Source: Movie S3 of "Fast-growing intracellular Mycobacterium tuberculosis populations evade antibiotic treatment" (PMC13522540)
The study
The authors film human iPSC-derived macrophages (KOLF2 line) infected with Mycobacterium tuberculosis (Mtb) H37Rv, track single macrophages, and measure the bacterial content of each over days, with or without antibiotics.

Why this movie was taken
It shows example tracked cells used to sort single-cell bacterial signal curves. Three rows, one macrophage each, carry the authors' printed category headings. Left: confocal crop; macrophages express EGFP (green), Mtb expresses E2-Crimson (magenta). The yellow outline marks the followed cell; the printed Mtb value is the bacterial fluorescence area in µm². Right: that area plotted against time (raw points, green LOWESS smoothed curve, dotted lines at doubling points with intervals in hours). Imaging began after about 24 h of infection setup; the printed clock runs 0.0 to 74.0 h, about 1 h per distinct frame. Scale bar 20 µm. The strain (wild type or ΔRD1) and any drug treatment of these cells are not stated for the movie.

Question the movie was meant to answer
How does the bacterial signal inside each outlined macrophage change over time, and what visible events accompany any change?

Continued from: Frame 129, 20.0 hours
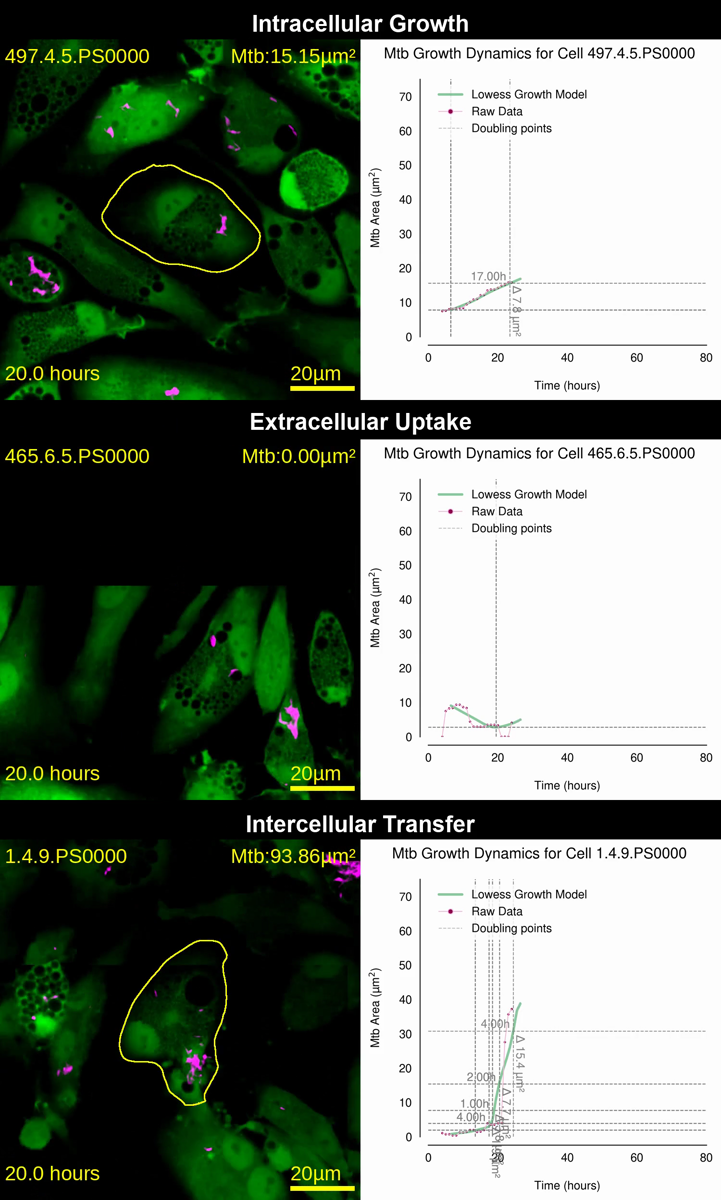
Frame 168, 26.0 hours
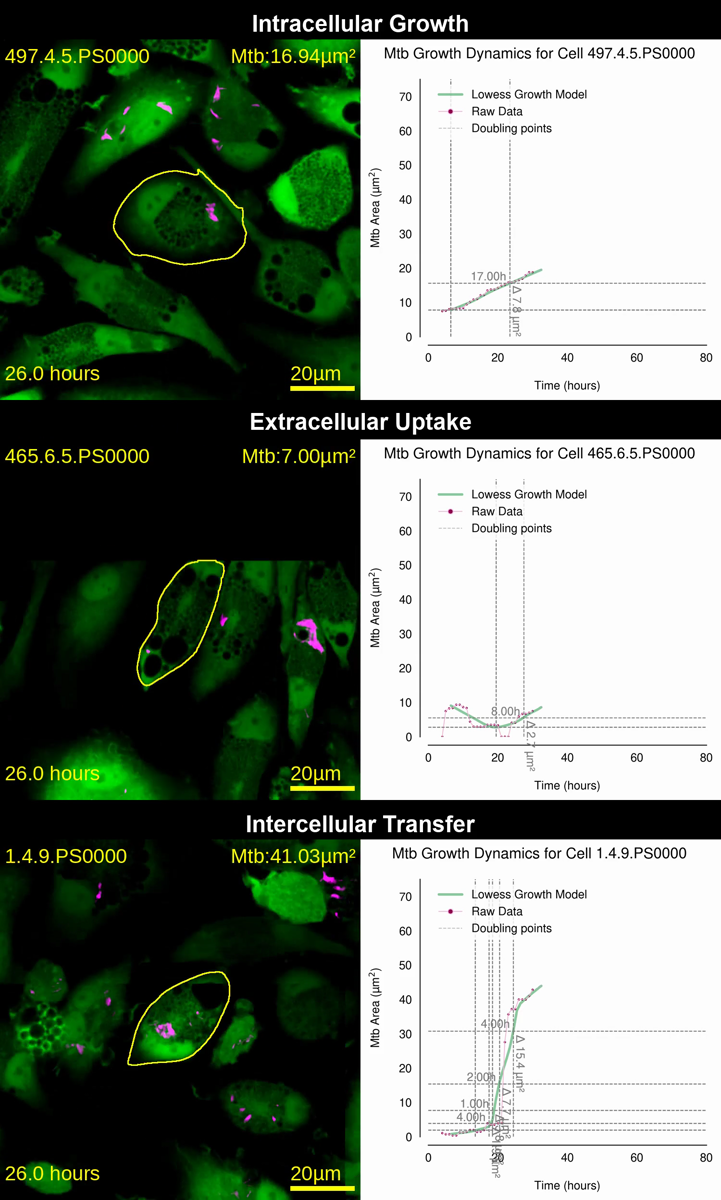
The third macrophage has survived its meal, and it was not the only diner. At 21 h its outline covers only the cell itself and reads 27.58 µm². The vacuolated body included at 20 h now lies outside as a small macrophage, which holds several rods by 22 h, so part of the 93.86 µm² probably belonged to it. A large and an elongated macrophage bordering the site also come to hold more bacteria, and bare rods lie between them at 21 h. The dead neighbour's Mtb have therefore probably been divided among several phagocytes. The tracked cell extends and withdraws a tail and gathers its share into a tight cluster deep in its cytoplasm. Its reading settles between 35.67 and 42.51 µm², ending at 41.03, a step and plateau that support one large uptake.

The first macrophage's cluster keeps enlarging slowly, wavering between 15.15 and 17.95 µm² while the cell stays intact. Continued replication is likely, since no new bacteria visibly join it.

The second macrophage, if tracking is correct, returns by 22 h and rises from 4.11 to 7.00 µm². Only small specks appear inside. The marked 8 h doubling is too fast for Mtb and probably reflects re-entry into the field. Its adjoining neighbour still carries bacteria, so transfer remains unproven.

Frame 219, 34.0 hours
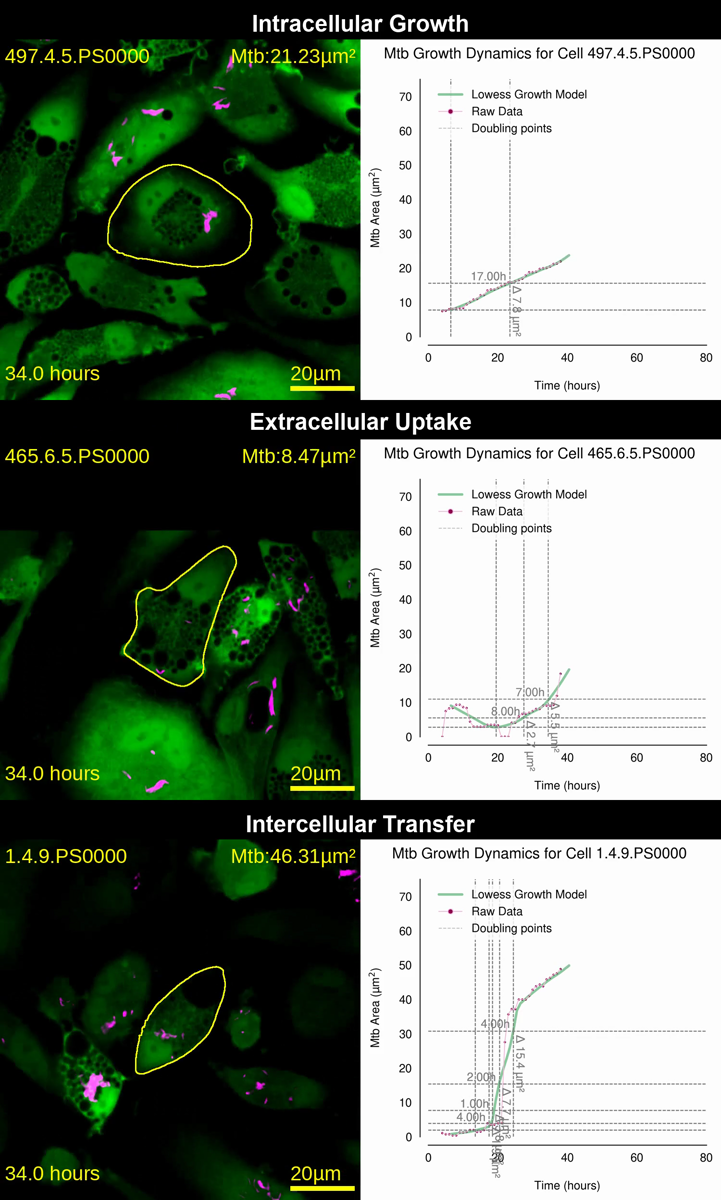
The first macrophage's Mtb keep replicating slowly. Their area rises from 16.94 to 21.23 µm², a pace equal to doubling in about a day, while they stay in one cluster beside the vacuoles and the host goes on changing shape intact.

The second macrophage shows no settled gain, fluctuating between 5.27 and 11.98 µm² with only specks among its vacuoles. The infected macrophage pressed against it changes abruptly: from 31 h it is brighter, more compact and carries more bacterial clumps, and a foamy, infected macrophage draws up beside it. It is possibly stressed and feeding on loaded material, but it still holds its bacteria at 34 h. The 7 h doubling is too fast for division, and the plotted points, which lead the clock by about two hours, already reach about 18 µm².

The third macrophage's cargo loosens into scattered rods, and few remain in this plane by 34 h. The reading nevertheless rises from 41.03 to 46.31 µm², so bacteria have probably moved out of the displayed plane rather than been lost; slow growth is possible, not confirmed. A nearby vacuolated macrophage comes to hold a large bundle, but its source is unseen.

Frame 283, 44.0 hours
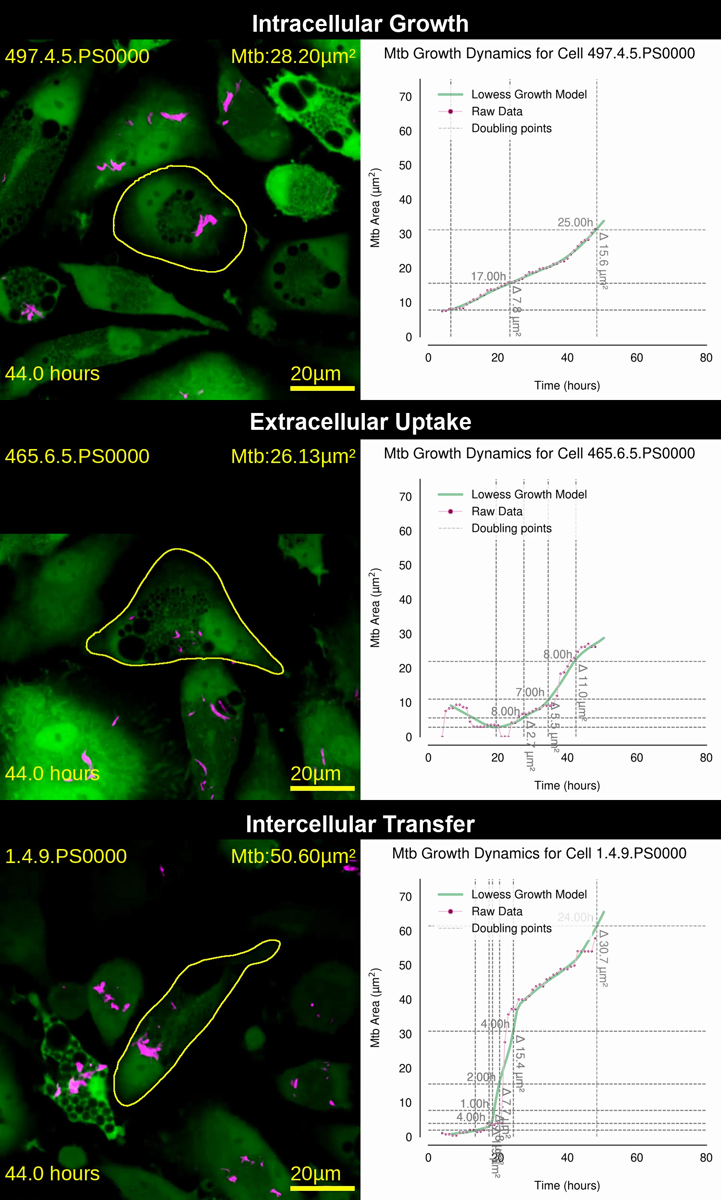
The second macrophage has probably taken up Mtb from a dying neighbour. The bright, compact, infected macrophage that touched it at 34 h is gone by 35 h, leaving the foamy infected macrophage behind it. Within the next hour the tracked cell's reading jumps from 9.30 to 20.56 µm², while small rods appear at the corner facing that site, with others just outside it. Division cannot double a load in one hour, so uptake of remains fits best, although no capture is visible and bacteria entering focus could contribute. The reading then climbs unevenly to 28.63 at 42 h and 26.13 by 44 h, with more short rods among its vacuoles. The foamy neighbour shrinks and dims from 39 h, has a bacterial clump at its margin by 42 h, is reduced to fragments at 43 h and is absent by 44 h, so it probably dies too.

The first macrophage's single cluster lengthens as its area reaches 28.20 µm², still doubling in about a day inside an intact host.

The third macrophage elongates, and its scattered cargo regroups into a cluster. Readings peak at 56.50 and end at 50.60 µm², compatible with slow replication after transfer. Its loaded neighbour becomes ragged and vacuolated, probably stressed, but its bacteria remain with it.

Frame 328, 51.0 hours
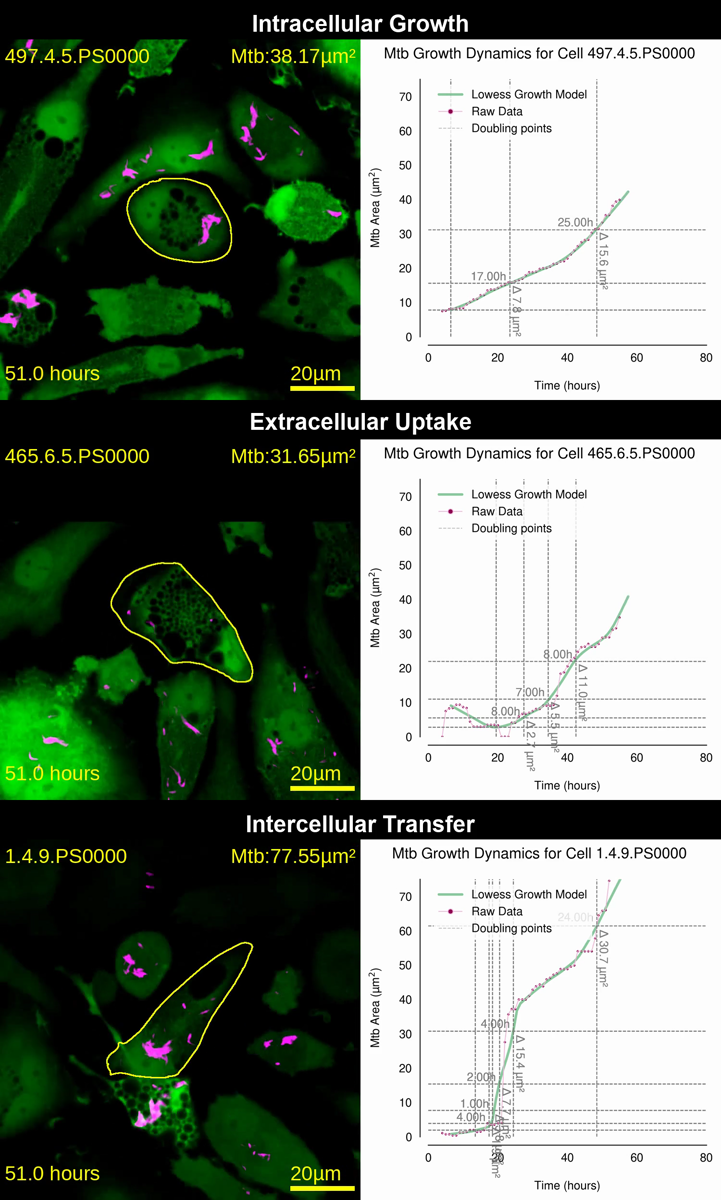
The third macrophage is probably now growing the Mtb it took from its dead neighbour. From about 40 µm² at 25 h its readings trend upward at a doubling of about 33 h, a pace division can explain; the marked 24 h doubling starts on the ramp of the transfer itself and so overstates growth. Its main cluster thickens while separate rods lie further along the cell. The host shortens at 48 h and re-extends by 49 h, so it remains motile. Single readings scatter widely, as in 64.54 then 53.06 and 74.55, 65.84, then 77.55 µm², so the last rise need not be a second uptake. From about 47 h the cell is pressed against its loaded, foamy neighbour, which draws into a compact mass, probably under stress. That neighbour keeps its bundle, so no transfer from it is evident.

The first macrophage's single cluster expands from 28.20 to 38.17 µm², somewhat faster than before, in an intact host whose vacuoles look larger. No bacteria visibly join it.

The second macrophage's uptake slows: it hovers near 26 to 29, then reaches 31.65 µm². Only specks show among its many small vacuoles, so most of its measured bacteria are probably outside this plane. Ragged cell material lies nearby from 50 h, without visible capture.

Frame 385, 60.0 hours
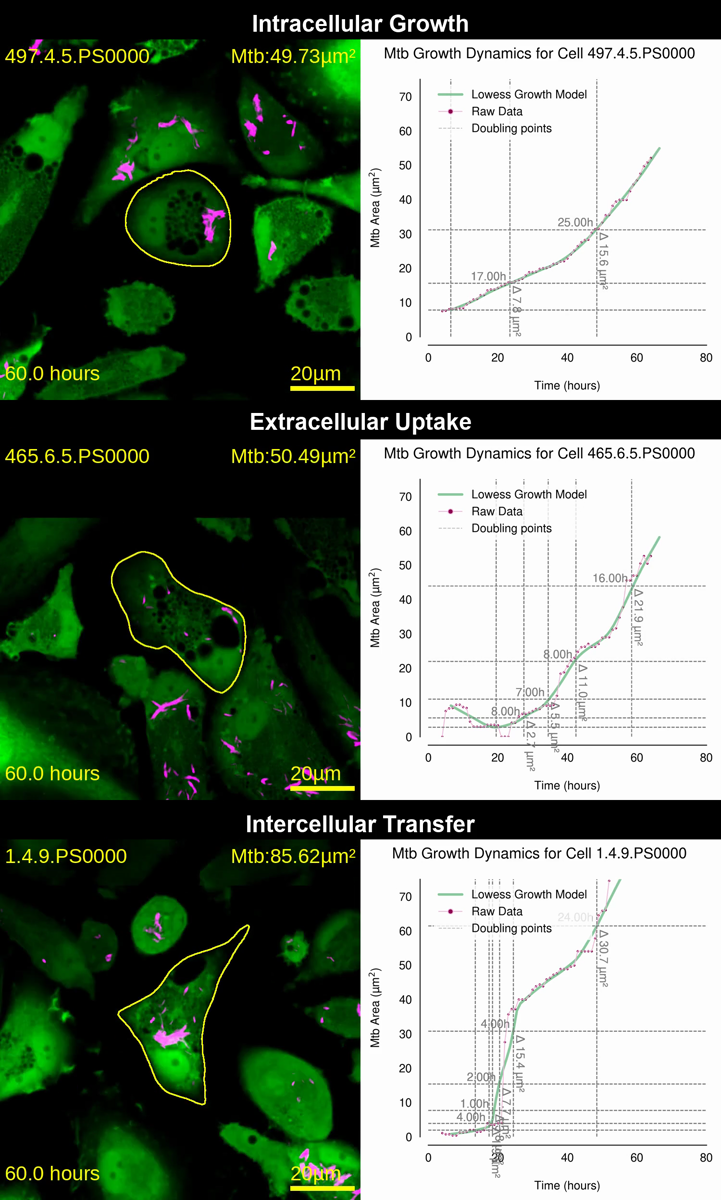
The third macrophage has not made a second large capture. At 52 h its outline also takes in the foamy neighbour, so the 223.75 µm² counts both cells; at 53 h they are outlined separately again at 77.12. The neighbour still holds its bundle at 57 h but has left the spot by 58 h, and the tracked cell spreads toward it. A loaded, vacuolated macrophage seen further off by 59 h could be the same cell displaced. The tracked load changes only from 84.32 to 92.30, then 85.62 µm², so most of that bundle went elsewhere. More separate rods appear around its cluster, consistent with continued growth.

The first macrophage's cluster becomes a denser mass beside the vacuoles, rising to 49.73 µm², again a doubling in about a day inside an intact host. A loaded, vacuolated macrophage nearby shrinks and loses most of its EGFP at 59 h, probably dying, while the tracked load shows no step.

The second macrophage climbs unevenly to 50.49 µm². Its jump from 28.92 to 45.59 between 52 and 54 h is too fast for division, yet few rods show in this plane and no capture is visible, so uptake and measurement scatter both remain possible. Its short rods become clearer as some vacuoles enlarge, probably by fusion.

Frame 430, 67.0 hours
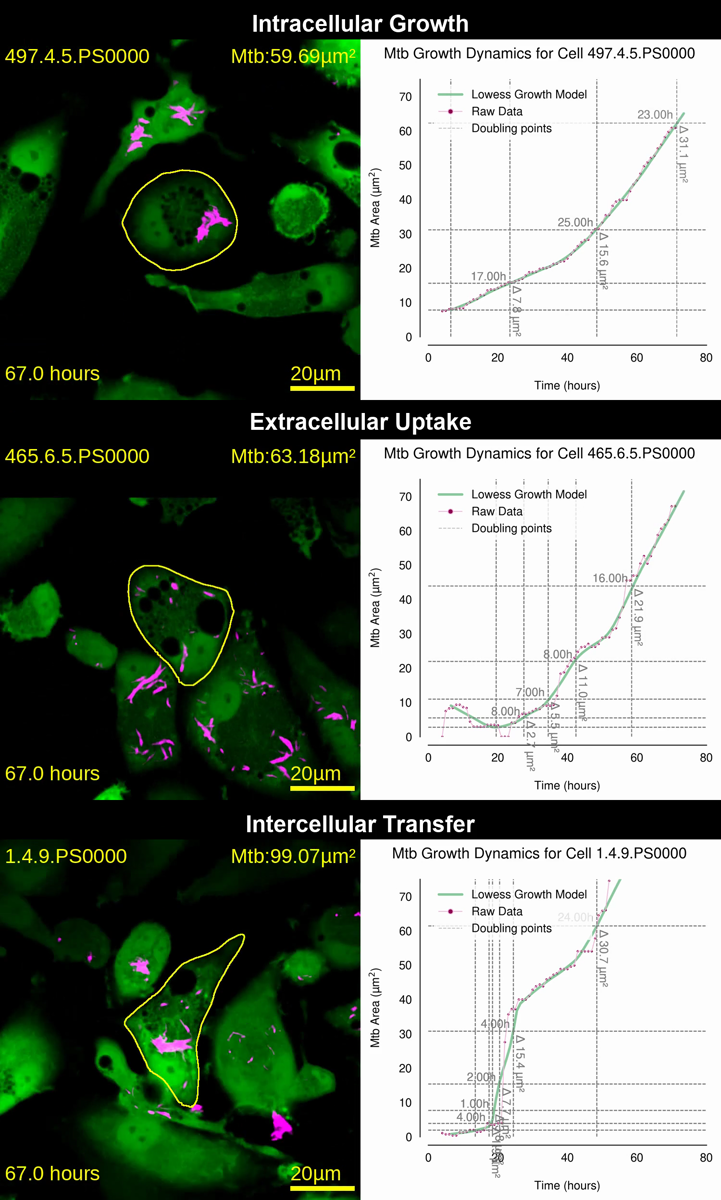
The first macrophage has let its Mtb go through nearly three doublings without visible loss of its own integrity, while infected cells around it break down. The load climbs smoothly from 49.73 to 59.69 µm², and the plot marks a third doubling after 23 h. This near-constant, day-long rate suggests that the host is neither halting replication nor adding bacteria from elsewhere. One infected neighbour fragments between 60 and 61 h and is gone by 62 h, and another macrophage contacts a bare bacterial clump nearby at 61 to 62 h, yet the tracked cell shows no step. The infected neighbour closest to it keeps its bacteria.

The second macrophage now gains at a pace that division alone could explain, reaching 63.18 µm². A brief drop to 42.26 at 63 h accompanies its contraction and recovers within an hour, so it is not killing. A long rod appears beside its nucleus at 67 h without a step in the reading, so it probably came into focus rather than from the heavily infected neighbour it touches.

The third macrophage keeps its dense cluster beside an intact-looking nucleus and rises slowly from 85.62 to 89.89 by 65 h, consistent with replication. The later rise to 99.07 is less secure, because bacteria from crowding neighbours now touch its lower tip.

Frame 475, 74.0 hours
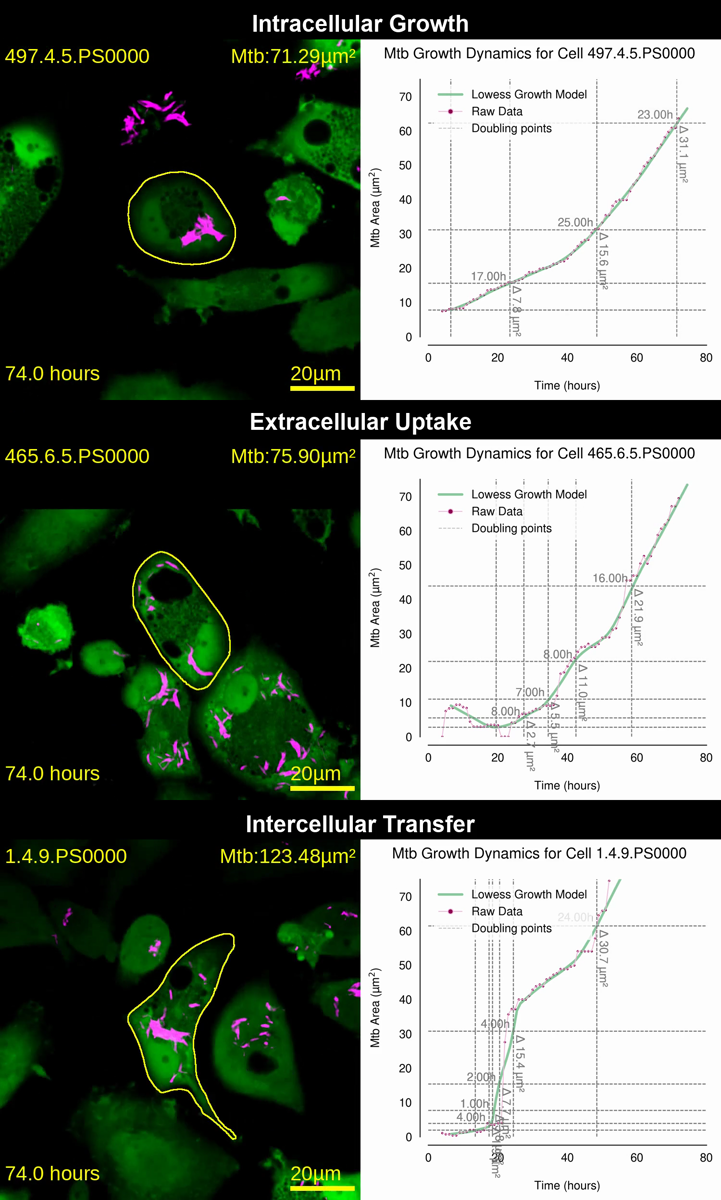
Three days on, all three tracked macrophages are alive and loaded with Mtb, and each load now rises at a pace division can explain, however it began.

The first reaches 71.29 µm², still doubling in about a day with its single cluster. Its infected neighbour contracts and brightens by 71 h, then loses its EGFP by 72 h, leaving bare bacteria. That neighbour probably died by membrane rupture, perhaps from its load: about 74 µm² of bacteria were visible in it at 70 h, against 45 in the tracked cell. The tracked cell does not contact the exposed bacteria and shows no step, which strengthens the case for internal replication.

The second elongates and climbs unevenly to 75.90 µm². The bacteria at its lower end lie clearly inside, beside the nucleus, while its neighbours keep theirs, so growth suffices, though small uptakes cannot be excluded.

The third reaches 123.48 µm², with more rods around its cluster. Its tip withdrew by 68 h and the reading stayed near 100, so neighbours' bacteria probably added little; a new tail extends at 74 h. Hourly jumps such as 103.52 to 118.25 probably reflect focus.

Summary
Human macrophages engulf Mtb, which from other work can resist phagosome maturation and divide about once a day. A cell's load therefore rises by division, by uptake, or by both.

The first macrophage fits replication. From about 8 µm² at 3 h, one cluster beside its vacuoles enlarges to 15 (20 h), 28 (44 h) and 71 µm² (74 h), a doubling of about 23 h, in an intact, motile host. No bacteria visibly join it.

The second reads zero, then 8.25 µm² by 3 h, probably because its infected part enters the field. Its load falls as it slips past the field edge, with the cell out of view at 19 to 21 h. An infected neighbour touching it is gone by 35 h, and its reading doubles within the next hour as rods appear at the facing corner. It ends at 75.90 µm², probably through uptake plus division.

The third stays near the detection limit until its loaded neighbour fragments at 19 h. It then gains about 40 µm², while other macrophages at the site also come to hold bacteria. This cargo probably grows inside its new host, reaching 123.48 µm². All three tracked cells are intact at 74 h, although several infected neighbours die or disappear.

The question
The movie answers partly. Signal rises in all three macrophages, with different courses. The first shows a smooth climb with marked doublings of 17, 25 and 23 h and one enlarging cluster, good evidence for internal replication. The third gives the clearest event: neighbour intact at 18 h, fragmented at 19 h, its bacteria inside the tracked cell by 20 to 21 h, although engulfment falls between frames. The 93.86 µm² at 20 h and 223.75 µm² at 52 h are unreliable: the second clearly, and the first probably, includes another cell. The second macrophage is weakest: the 35 to 36 h jump is too fast for division and follows a neighbour's disappearance, but no capture is seen, and field-edge and focus losses interfere. Plotted points are smoothed and lead the clock by about two hours, so they hide single-hour outliers. Strain, drug effect and bacterial viability cannot be judged.

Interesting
1. Bacterial arrangement may record the route of gain. The replicating load stays as one cluster, whereas the stepwise gainer holds scattered rods. Confidence is low, with one cell each; most of the second cell's measured bacteria are not visible in the displayed plane, and transferred cargo both scatters and regroups. Test: cluster scoring in z-stacks of many tracked cells, with LAMP1 and galectin-3 reporters to separate intact phagosomes from damaged ones or cytosol.

2. Mtb probably survives its host's death and regrows in the macrophages that eat the remains, and one death seems to seed several of them. After transfer the third cell's readings double in about 31 h (25 to 74 h); the marked 24 h starts on the transfer ramp. In primary human macrophages, 89% of cells that internalized dead infected cells died, with a median time to death of 3.2 h (PMC5319838), yet this one lives at least 54 h. Test: frequent z-stacks with death and bacterial viability reporters, while blocking phosphatidylserine recognition.

3. A living host can permit fast growth, and load alone may not decide its death. The first cell's 23 h doubling in a live macrophage contrasts with a median above 100 h in live and 21 h in dead primary macrophages (PMC5319838). Its neighbour died with about 74 µm² of visible bacteria against 45 in the first cell, but the third survives with about 69. Confidence is low, with so few cells. Test: track death against load, with membrane-integrity dye and wild-type versus ΔRD1 bacteria.

